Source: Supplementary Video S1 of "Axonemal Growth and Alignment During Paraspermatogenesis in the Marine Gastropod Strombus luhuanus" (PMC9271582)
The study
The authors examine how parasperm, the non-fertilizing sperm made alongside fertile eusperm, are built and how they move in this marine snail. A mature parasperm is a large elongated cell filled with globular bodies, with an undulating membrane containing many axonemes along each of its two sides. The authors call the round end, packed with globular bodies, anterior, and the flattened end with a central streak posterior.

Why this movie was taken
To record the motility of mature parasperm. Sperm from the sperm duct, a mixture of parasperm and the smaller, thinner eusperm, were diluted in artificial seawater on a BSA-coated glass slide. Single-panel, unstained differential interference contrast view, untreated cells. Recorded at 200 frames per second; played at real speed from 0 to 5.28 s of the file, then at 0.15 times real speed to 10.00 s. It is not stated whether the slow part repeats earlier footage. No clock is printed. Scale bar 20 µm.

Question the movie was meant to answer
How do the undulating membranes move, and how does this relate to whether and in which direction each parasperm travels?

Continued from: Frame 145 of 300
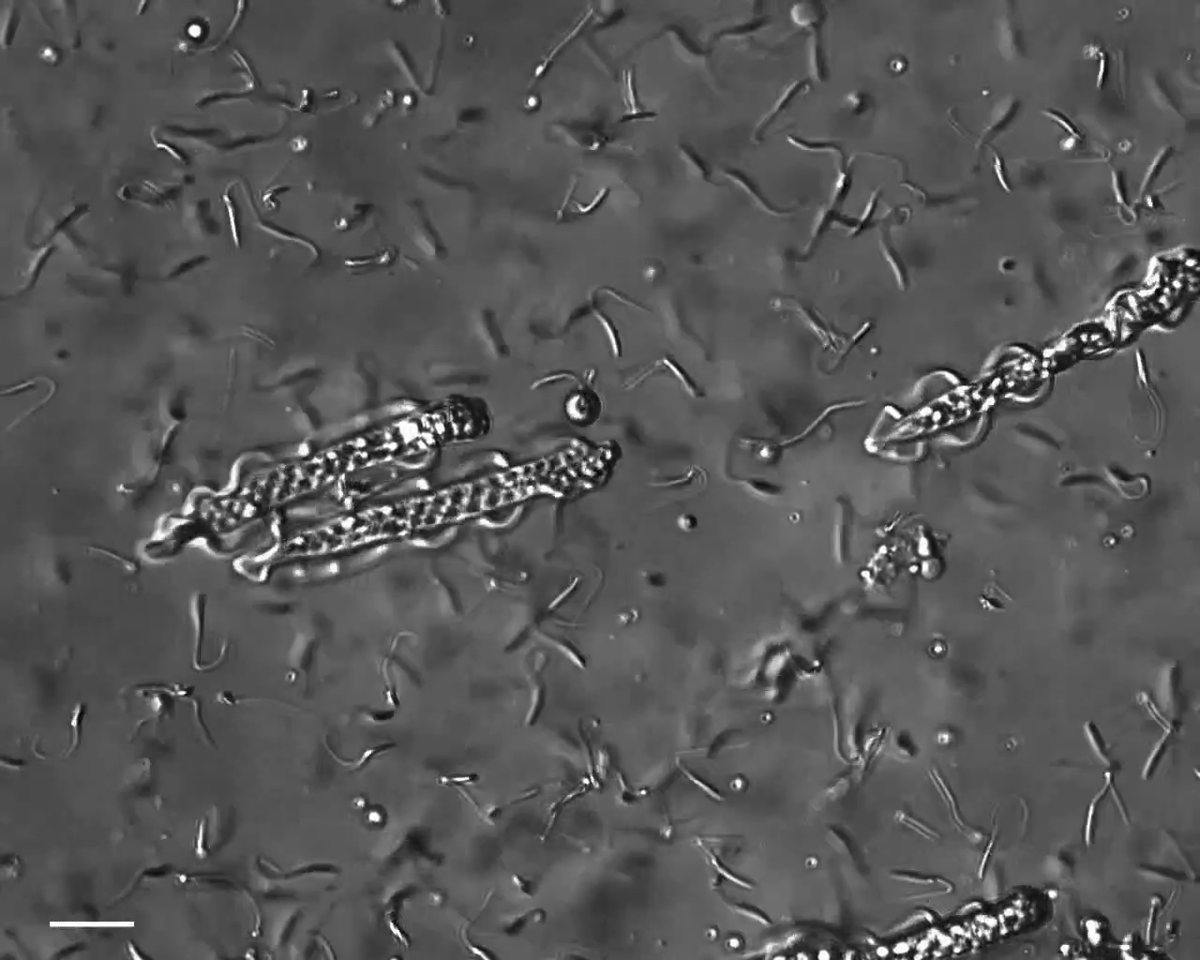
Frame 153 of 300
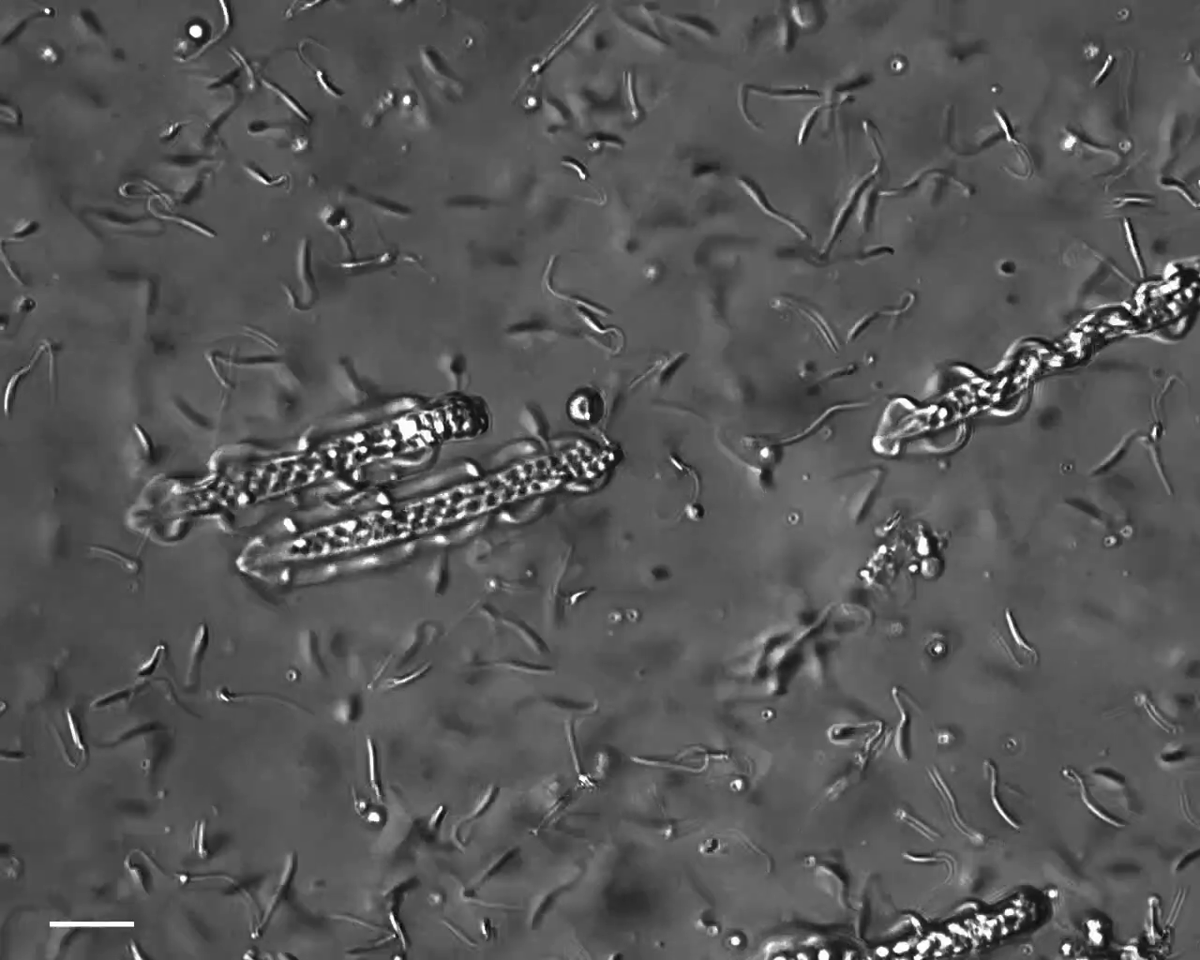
The twisted parasperm now links its tail cycle to a membrane bend. Its posterior narrows to a straight rod, a rounded bulge forms just ahead of the rod, and within about 0.1 s that bulge broadens to the very end as the lobe. The next fold forward on the outer flank also shifts about 6 µm posteriorly. This supports the earlier idea that arriving waves open the flexible end, probably by unrolling it. Ahead of that fold, one outer fold midway along the cell still does not move, as if this stretch of membrane were held. The tail swings about 6 µm away from its neighbour while the anterior stays put.

The stalled neighbour shows the same direction. On its inner flank, one fold runs into the tail and disappears there as the hooked end smooths to a taper, and the next fold follows by about 15 µm in 0.27 s. Both stalled cells therefore carry posterior-running waves, which favours attachment or hindrance over reversed beating.

The isolated parasperm's tail follows by 1–2 µm, anterior first, as its tip broadens, while its folds also run posteriorly on both flanks.

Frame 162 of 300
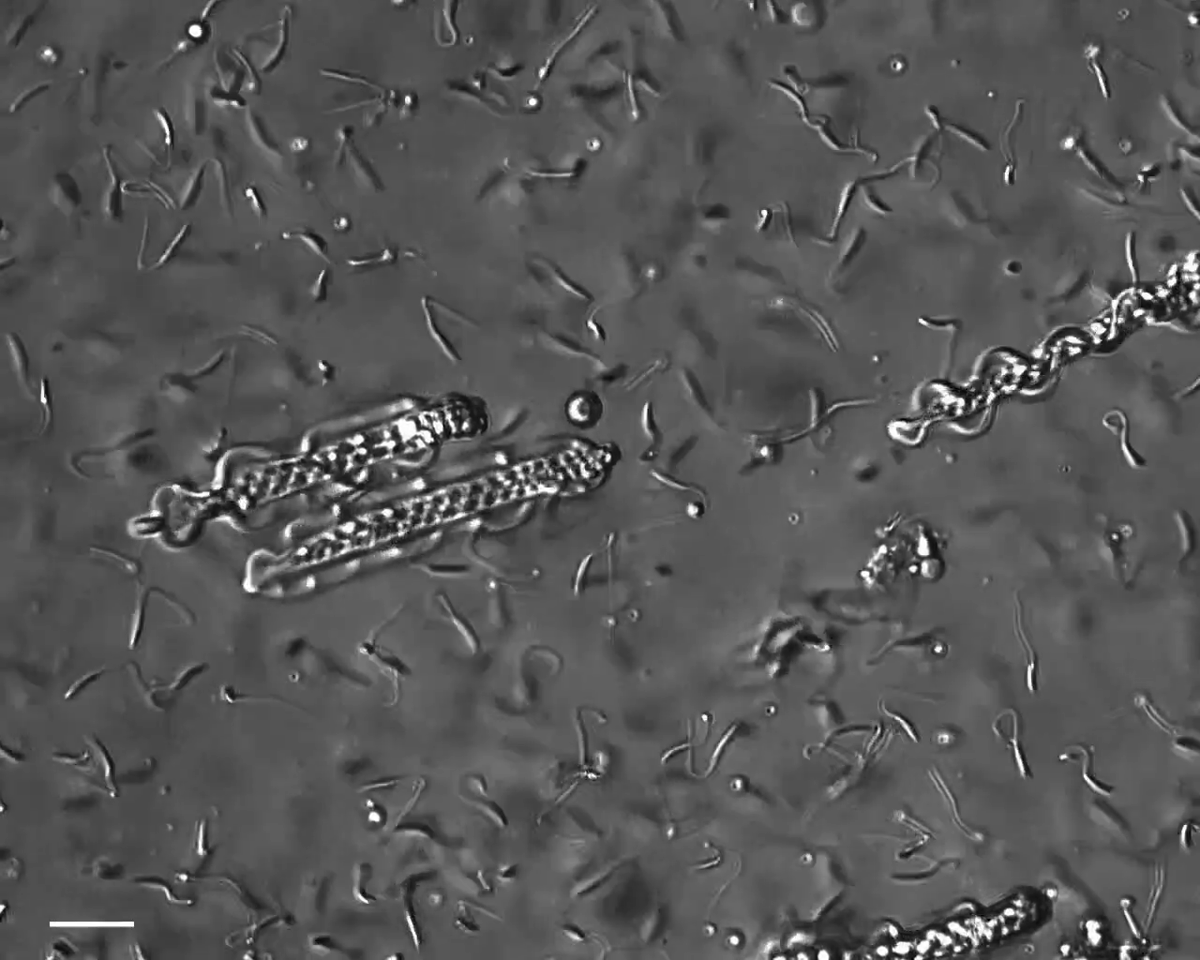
The stalled neighbour's inner membrane carries another bend into its tail. The rearmost fold shifts roughly 6–8 µm toward the posterior through intermediate positions, and the smooth taper becomes hooked and then a blunt knob as the fold arrives. The tail meanwhile swings about 5 µm away from the twisted cell with no clear forward gain, which again fits local attachment rather than absent wave drive.

The twisted parasperm collapses its posterior lobe to a dark, narrow rod within about 0.1 s, about 0.43 s after the last collapse. A rounded bulge forms just ahead of the rod and widens around a gap, repeating the order of the last cycle, so an arriving bend probably starts each reopening. Its anterior stays put.

The isolated parasperm's tail follows by up to 4–5 µm, some of it reshaping as the broad tip narrows. Its folds still run toward the posterior on both flanks as it travels.

Wave speeds, the tail rhythm and eusperm jumps all keep their earlier pace, so this stretch still plays at real speed.

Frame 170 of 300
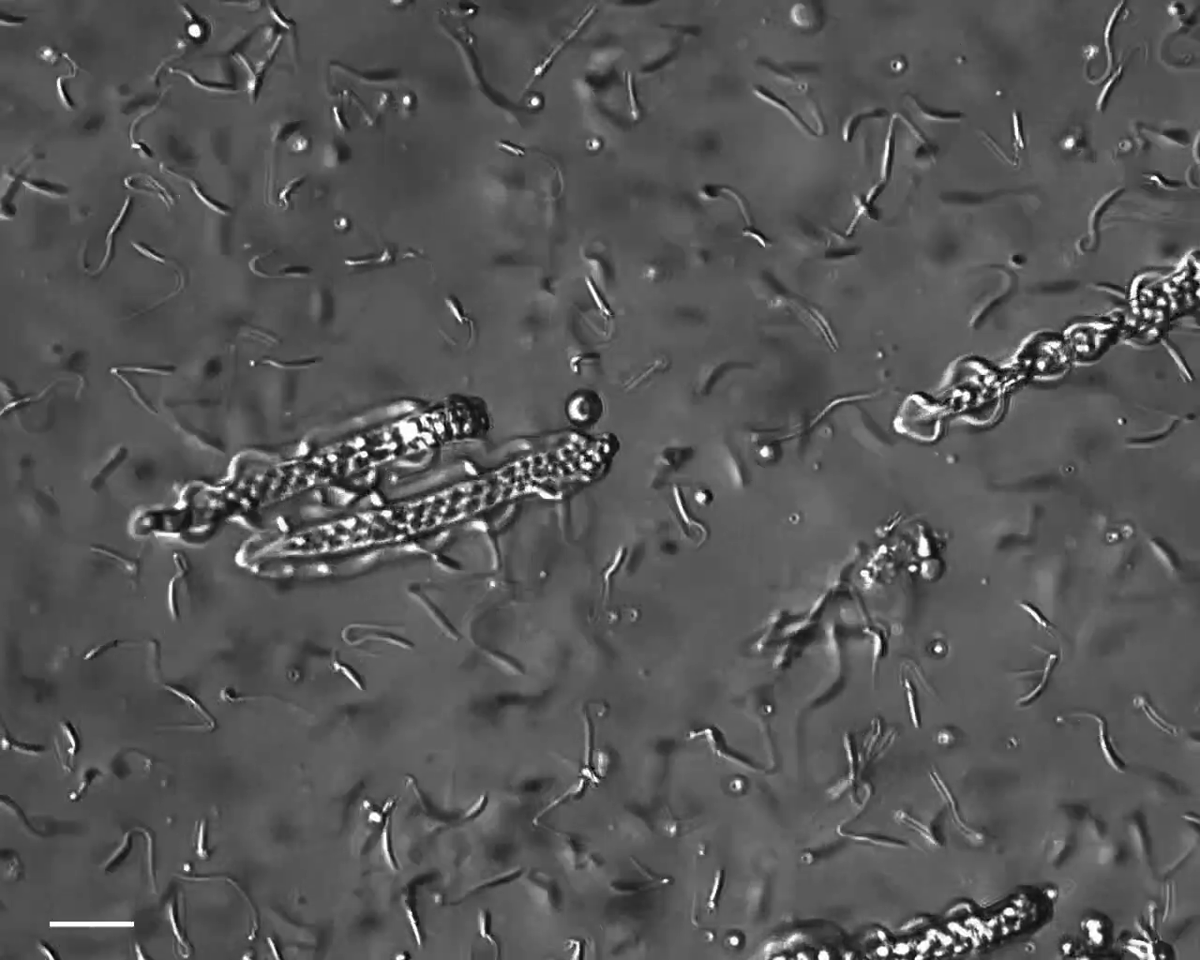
The stalled parasperm keeps sending waves toward its posterior, and now its granule-filled core bends as well. On the flank facing the twisted cell, one fold near the front shifts about 8 µm posteriorly in 0.27 s, and the next one behind it about 10 µm, near the earlier speeds. A kink forms behind the anterior, and its outer edge creeps a few micrometres posteriorly, so the bend may travel with the membrane wave. The tail smooths from a knob to a taper and swings about 6 µm toward the twisted cell, without clear forward travel. Eusperm beating against its outer flank could add to this rocking.

The twisted parasperm's bulge widens into an end lobe within 0.1 s, then the lobe collapses to a dark, narrow rod around an unmoved anterior, 0.43 s after the previous collapse. The isolated parasperm's tail follows by about 2 µm, and the folds on both its flanks still run posteriorly. Its bends thus keep the direction that fits its anterior-first travel even though most of its visible length is now wavy.

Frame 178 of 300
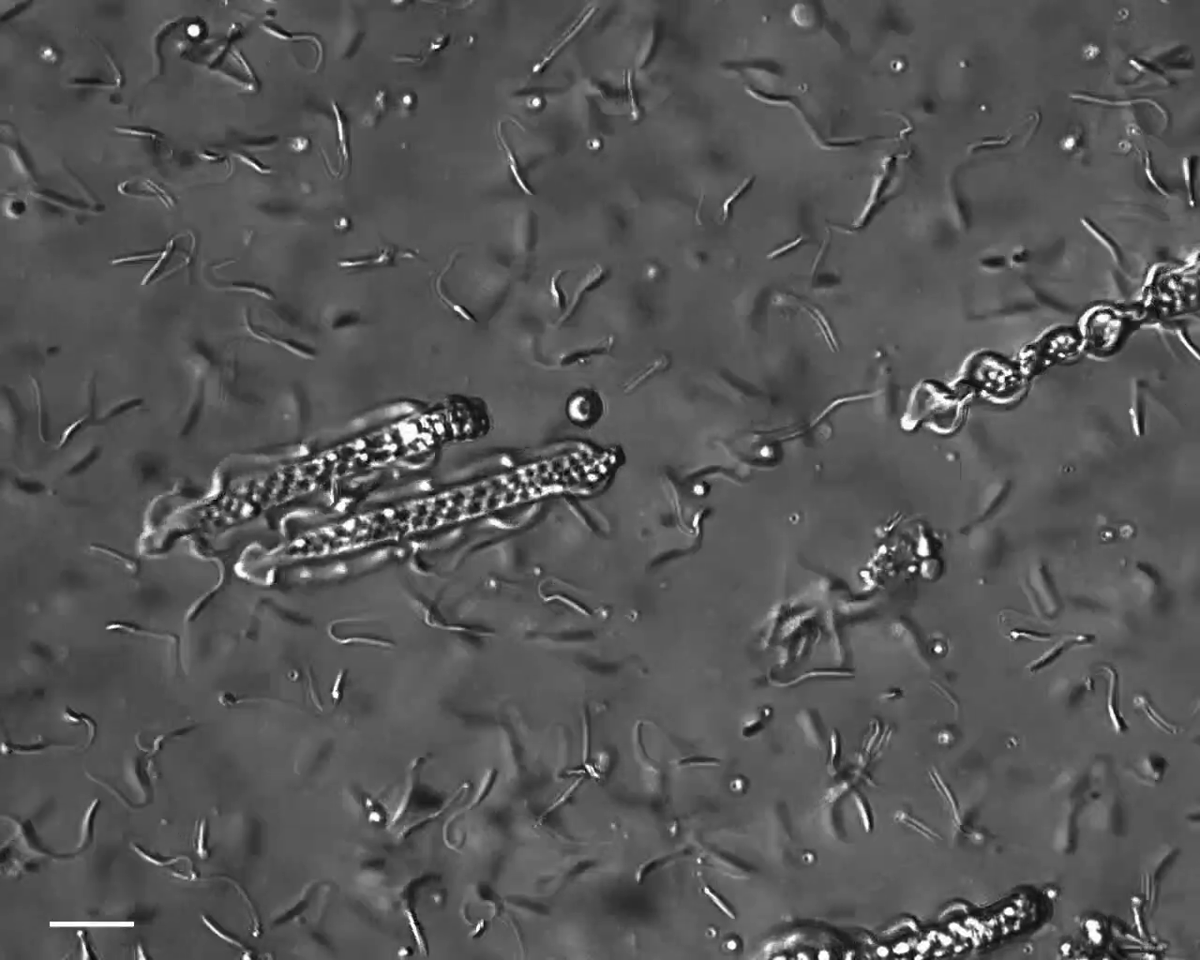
The twisted parasperm gives the clearest view so far of a membrane wave opening its tail. On the outer flank, the rear bend moves about 9 µm toward the posterior in 0.27 s through intermediate positions. As it advances, it overruns the dark terminal rod and spreads to the end as a broad, flattened lobe. The next outer fold ahead moves only about 4 µm, and the one midway along the cell not at all, so this wave speeds up toward the free end. This again suggests that the arriving bend unrolls the flexible end. A eusperm touches the tail only after opening has begun, so it did not start this cycle. The granule-packed anterior stays put, as expected if the cell is held despite posterior-running waves.

The stalled neighbour straightens the kink behind its anterior. Its front extends about 2–3 µm while its tail stays in place and turns from a taper into a knob, so this is probably unbending rather than travel.

The isolated parasperm's tail follows by 1–2 µm. One rounded bulge on its upper flank runs about 12 µm into the tail, about 45 µm/s, and spreads it from a small knob into a broad end. Waves in the travelling cell therefore run posteriorly and reshape its tail as in the twisted cell.

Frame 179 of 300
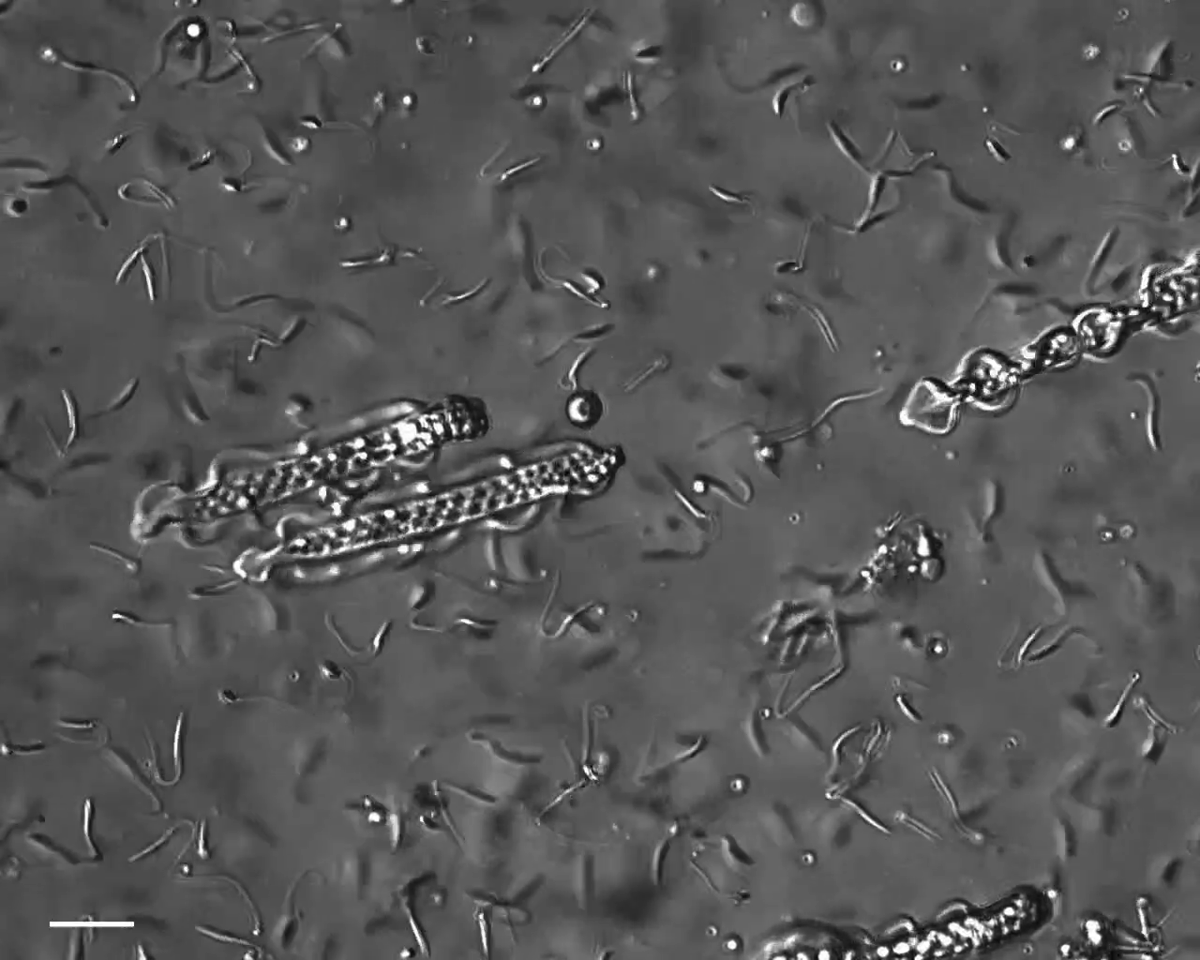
The isolated, travelling parasperm carries its posterior-running waves one step further. Its two best-defined rounded folds each shift about 1 µm toward the posterior, while its tail tip stays put and spreads into a flattened, diamond-shaped end. The shift is far smaller than the roughly 14 µm between folds and continues the same movement seen over the preceding views, so these are the same folds. Its waves thus run like those of the stalled pair, and in the direction that fits its anterior-first travel.

The twisted parasperm spreads its tail lobe a little further around an unmoved anterior. The eusperm that touched this tail is no longer there, so it is not needed to hold the lobe open. The stalled neighbour barely changes, apart from small steps of its folds.

Many free eusperm change position or shape within this single step of about 1/30 s. They beat much faster than the parasperm membranes, too fast for me to give speeds from these views.

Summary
Parasperm swim with undulating membranes, in which many axonemes bend together into travelling waves. A wave running toward the posterior should push water that way and drive the cell anterior first.

Frames 1–179 play about 6 s at real speed. From frame 180 the movie cuts back to its start and replays the first 0.6 s in slow motion, so the late frames are not new events. The isolated parasperm travelled anterior first throughout: its front advanced about 23–25 µm by frame 108 (3.6 s), before reaching the field edge, and its tail about 45 µm by frame 179, roughly 7–8 µm/s. The two paired cells stayed in place while their membranes beat; the cut-off fourth cell also stayed put, its visible folds moving slowly. Folds ran posteriorly on both flanks of all three complete cells, mostly at 35–50 µm/s, except on the twisted cell's outer flank, where one fold stayed fixed midway and moving folds (about 20 µm/s) appeared only behind it. Stalling therefore did not reflect lack of beating or reversed waves; attachment or hindrance is more likely.

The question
The movie answers this for forward swimming. In the only travelling cell, waves ran posteriorly on both flanks at about 45 µm/s relative to the cell, and it moved the opposite way at roughly one-sixth of that speed. The slow replay shows the same direction at 200 frames per second, so the real-speed reading is not a sampling illusion. Posterior waves alone do not ensure travel, since the paired cells carried them without progress (frames 1–179).

No cell here reversed, so the opposite case is not tested. In a companion recording of the study, a parasperm moves several times faster with its narrow, probably posterior, end leading, while its waves run away from that end. Other work on this species also links posterior-to-anterior waves to backward swimming, most often soon after dilution in seawater (PMC13657279).

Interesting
1. In the travelling cell, an early posterior twist straightens (frames 1–42), then a twisted or kinked region spreads backward from just behind the anterior (67) through the front and middle (108, 153) to nearly the whole cell (179), while waves and progress continue. The two membranes may apply torque to a flexible core. Moderate confidence; three-dimensional high-speed imaging of marked globular bodies could separate twisting from planar bending.

2. Each flank keeps its own beat. The stalled neighbour's inner membrane beats about 1.7 times a second and its outer one about 2.6; the twisted cell's outer and inner membranes beat about 2.3 and 2.8 times. The twisted cell's tail collapses every 0.43–0.44 s, matching its outer membrane, as a new outer fold appears about 30 µm ahead of the tip. The timing match is strong, but the cause is inferred; disabling one membrane would test it.

3. The twisted cell's fixed outer fold, and the stalled neighbour's two ends swinging while its middle barely moves (frames 117–170), suggest local adhesion, though crowding or eusperm contact could contribute. Moderate-to-low confidence; gently lifting the cells free, changing the coating, or using deeper chambers should restore travel if adhesion holds them.

